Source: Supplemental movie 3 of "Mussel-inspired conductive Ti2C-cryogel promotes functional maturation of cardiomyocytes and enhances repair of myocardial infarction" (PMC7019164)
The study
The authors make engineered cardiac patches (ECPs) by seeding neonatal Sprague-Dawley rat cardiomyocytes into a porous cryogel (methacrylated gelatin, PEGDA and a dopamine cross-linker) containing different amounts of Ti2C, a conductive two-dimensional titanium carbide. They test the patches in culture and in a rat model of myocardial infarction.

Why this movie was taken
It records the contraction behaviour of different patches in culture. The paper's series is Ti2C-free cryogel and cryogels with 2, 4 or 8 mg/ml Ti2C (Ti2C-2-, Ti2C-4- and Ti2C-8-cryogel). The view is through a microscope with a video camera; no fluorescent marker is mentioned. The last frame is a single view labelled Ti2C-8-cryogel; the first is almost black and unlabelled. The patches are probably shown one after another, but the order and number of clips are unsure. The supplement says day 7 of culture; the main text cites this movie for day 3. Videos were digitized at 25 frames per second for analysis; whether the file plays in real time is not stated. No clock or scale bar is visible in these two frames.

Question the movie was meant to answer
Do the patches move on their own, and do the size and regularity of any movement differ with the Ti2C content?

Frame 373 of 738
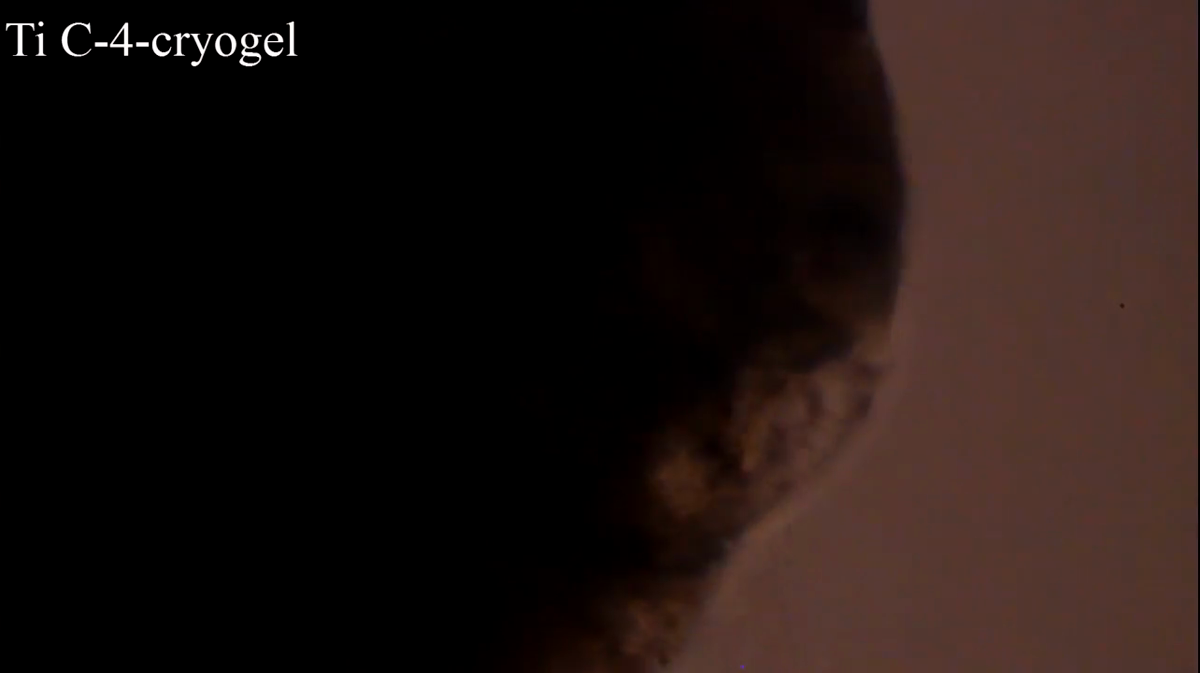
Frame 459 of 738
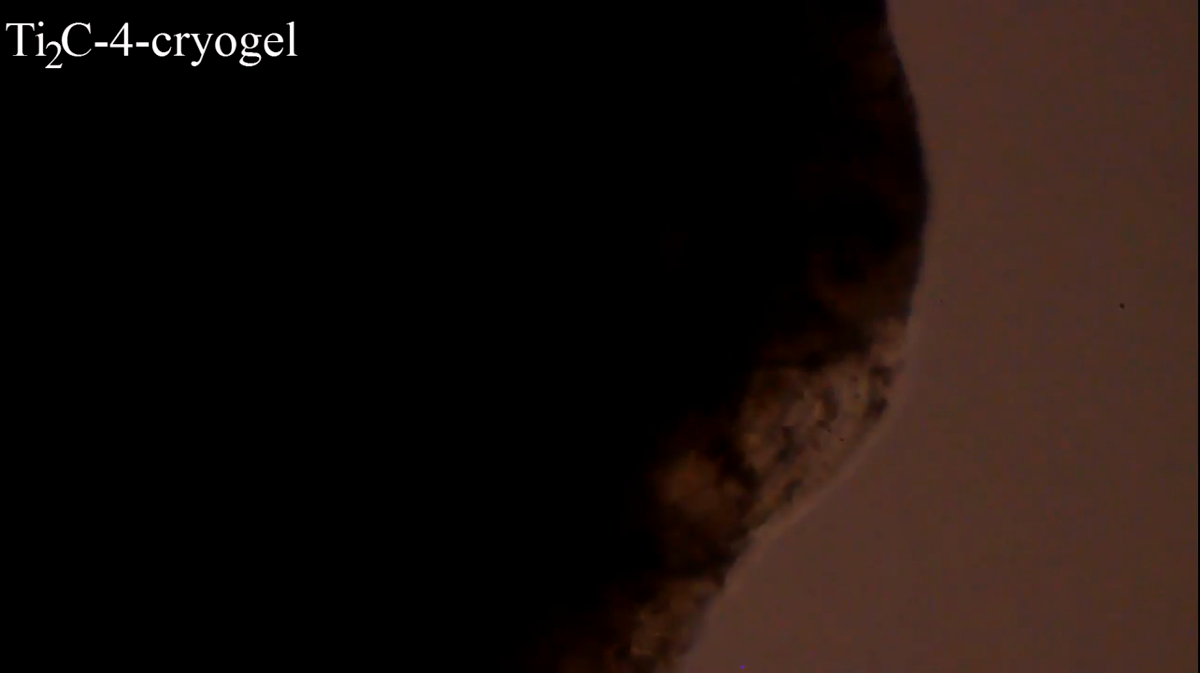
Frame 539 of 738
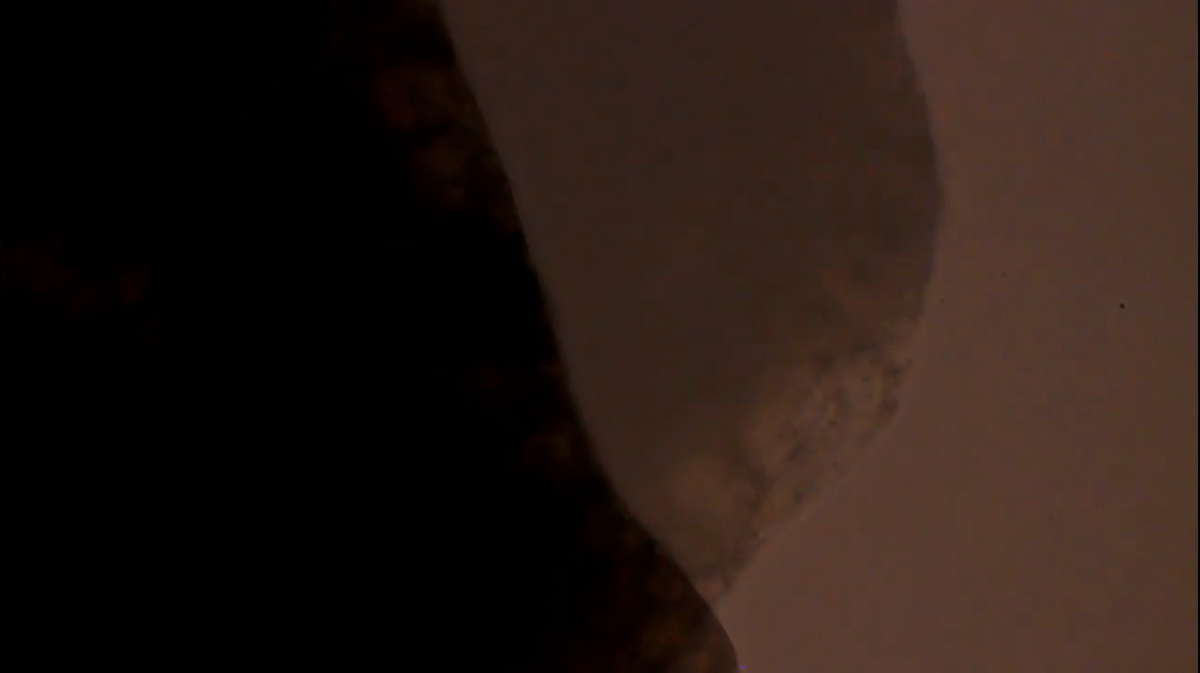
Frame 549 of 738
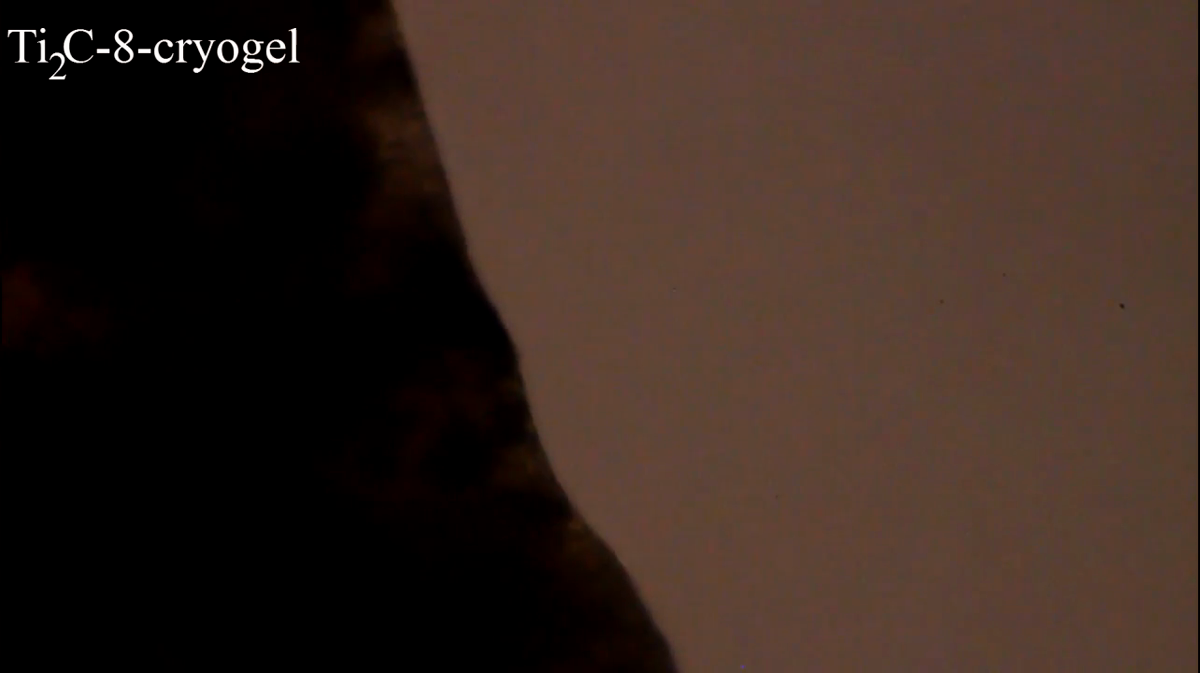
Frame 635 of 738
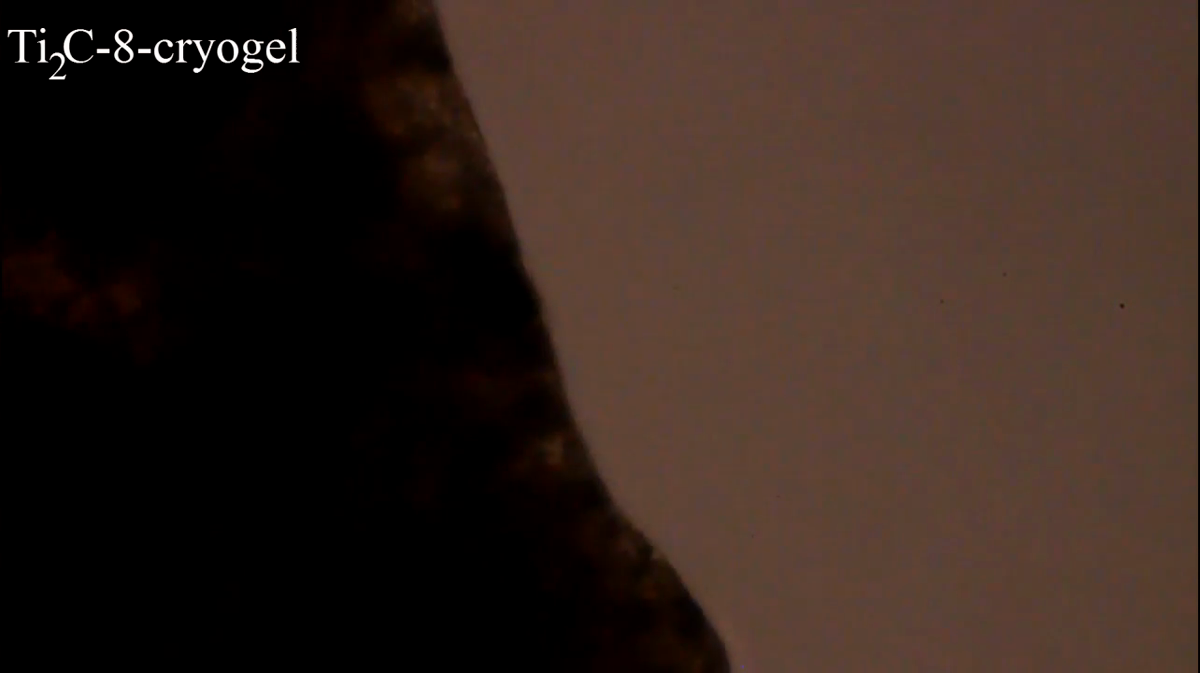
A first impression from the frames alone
Strength and regularity separate: Ti2C-8 moves furthest but beats unevenly, Ti2C-4 is almost clockwork. Seen: Ti2C-4 strokes come every 13-14 frames until its last beat. Ti2C-8 pulls start near 545, 569, 588, 602, 622, 637, 653, 670 and 708, so its gaps run from 14 to about 38 frames although strokes stay strong. Rate is not ordered by dose either. If Ti2C only improved coupling, size and regularity would be expected to rise together. Inference: a larger recruited mass may contain competing pacemakers, or the large sink may sometimes stall a pacemaker. One patch per dose could also produce this by chance.

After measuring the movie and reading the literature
The strongest-beating heart patch filmed beats least evenly
In the one clip of each kind, the heart-muscle patch with the most conductive filler moves furthest but at uneven intervals with one long pause, while the patch with half as much filler beats almost like a clock; the paper states the reverse about rhythm, and a second movie of a high-filler patch shows no pause, so dose cannot be shown to be the cause.

What cannot be tested comes first: there is one microscope clip per dose, no voltage map and no pacing. The observation is real for these clips; its cause and any link to dose are not shown.

In the one Ti2C-4 clip the margin moves 27-29 pixels every 13.9 frames, with a coefficient of variation (CV) of 0.038 over ten intervals. In the one Ti2C-8 clip it moves 48-61 pixels at intervals of 18.6, 14.0, 20.3, 14.4, 16.7, 16.4 and 39.5 frames: CV 0.44, or 0.145 without the pause. The unevenness test passes without the pause (Levene p=0.007) but not with it (p=0.09). Stroke duration is about 7 frames in both patches; what varies is the rest between strokes.

Editing is unlikely. No frames are held inside the clips, noise continues through the pause, and strokes after longer rests are slightly deeper (Spearman 0.96, n=7; 0.94 without the pause). A cut in a still stretch cannot be excluded.

The paper reports the larger Ti2C-8 movement (Fig 6D) but says that Ti2C-8 is stable and Ti2C-4 irregular. By eye, its three Ti2C-8 traces in Fig 6C are even and without a pause. The clip, which shows the edge in Fig 6B, resembles none of them.

Is the high dose responsible? Evidence is mixed, mostly against. Movie 4, a Ti2C-8 patch filmed by eye, has 18 beats, no pause and CV 0.08-0.095. The Ti2C-2 clip also has a pause (CV 0.21). Yet Movie 4 still varies more than the Ti2C-4 clip, so 2 of 2 Ti2C-8 recordings exceed 1 of 1 Ti2C-4 recording. The signals differ, and this is too few to decide. The calcium movie is unusable because of held frames.

The likeliest account, inferred, is ordinary pacemaker instability in unpaced neonatal cells. The nearest opened paper, PMC9541716, describes irregular intervals, pauses and jumping start sites in murine ventricular cultures; PMC4452796 shows dependence on substrate; PMC4160570 shows bursting in rat engineered tissue.

The first reader's mechanisms gain little. Outward creep of the margin before strokes suggested a distant starting site, but it does not follow interval significantly (rho 0.61, p=0.15; local rise -0.43). Alternation of long and short intervals is only suggestive (rho -0.77, p=0.07). A regularly blocked pacemaker fits poorly, since intervals are not multiples of one period.

What remains is a mismatch between a rhythm claim and one clip of its own movie. Several patches per dose, filmed for minutes with mapping, would settle it.

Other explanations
1. Two or more competing start sites in this patch (about 25%, as one mechanism inside the best explanation). For: intervals tend to alternate (lag-1 Spearman -0.77, n=6 pairs, p=0.07); an interior spot shifts outward by a few px at 703-707 before the pull. Against: the outward creep before strokes does not follow interval significantly (peak position rho 0.61, p=0.15; 0.37 without the pause; local rise over 4 frames rho -0.43), and the largest local rise (9.4 px) precedes a 14-frame interval, where relaxation is still under way. No onset gradient along the margin was resolved.
2. One pacemaker with intermittent block or a stalled pacemaker (about 10%). Against: intervals (14.0, 16.5, 18.6, 20.3, 39.5) are not multiples of one period; only the last could be missed beats.
3. High Ti2C lowers regularity, by load or competing foci (about 15%). For: 2 of 2 Ti2C-8 recordings exceed the CV of 1 of 1 Ti2C-4 clip. Against: Movie 4 lacks pauses; Fig 6C Ti2C-8 traces are even; Ti2C-2 also pauses.
4. Cuts or dropped frames (about 5%). Against: constant stroke width, interval-graded trough, smooth drift and live noise in the pause. A cut in a still stretch cannot be excluded.
5. Cooling, medium disturbance or run-down during the take (about 15% as a contributor; the long pause is late). Not testable.
6. Swapped labels (about 3%). Movie and Fig 6B agree; an earlier swap is not tested.

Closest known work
Nearest opened: PMC9541716, neonatal/fetal murine ventricular monolayers: interbeat intervals fluctuate irregularly with short runs and long pauses, and the site of origin jumps. Same: irregular spontaneous timing in coupled tissue. Differs: monolayer, no conductive filler, electrical mapping.
PMC4452796 (opened): neonatal rat monolayers; SD of the period, pauses and starting sites depend on the substrate. Differs: PDMS versus glass.
PMC4160570 (opened): rat engineered heart tissue beats at baseline in bursts with 30-40 s of inactivity. Differs: burst scale, no conductive filler.
Not opened, abstracts only: PMC5684290, PMC8178324, rhythm of coupled cells; PMC11041746, Ti3C2Tx collagen.
Left as new: only that this clip of a Ti2C-8 patch contradicts its own paper's rhythm statement. The searches found no paper reporting larger strokes with lower regularity at higher MXene content, but they cover open titles and abstracts only.

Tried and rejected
Held, repeated or looped frames: none in the clips apart from 737. Onset gradient along the margin: within about half a frame, unresolved at 2-frame sampling. Outward creep as a marker of long-interval beats: looked suggestive in a check (+10 to +15 px against +3 to +6), not significant and not specific when tested; dropped as evidence. Block of a fixed period: intervals are not multiples. Optical flow on Movie 4 failed from glare and shake; stabilised surface brightness worked, with a dish-rim control, and again when blocks were chosen by total power and not by one period. Movie 2 intervals: rejected for held frames. Phase correlation inside the Ti2C-8 margin locked to zero and was ignored.

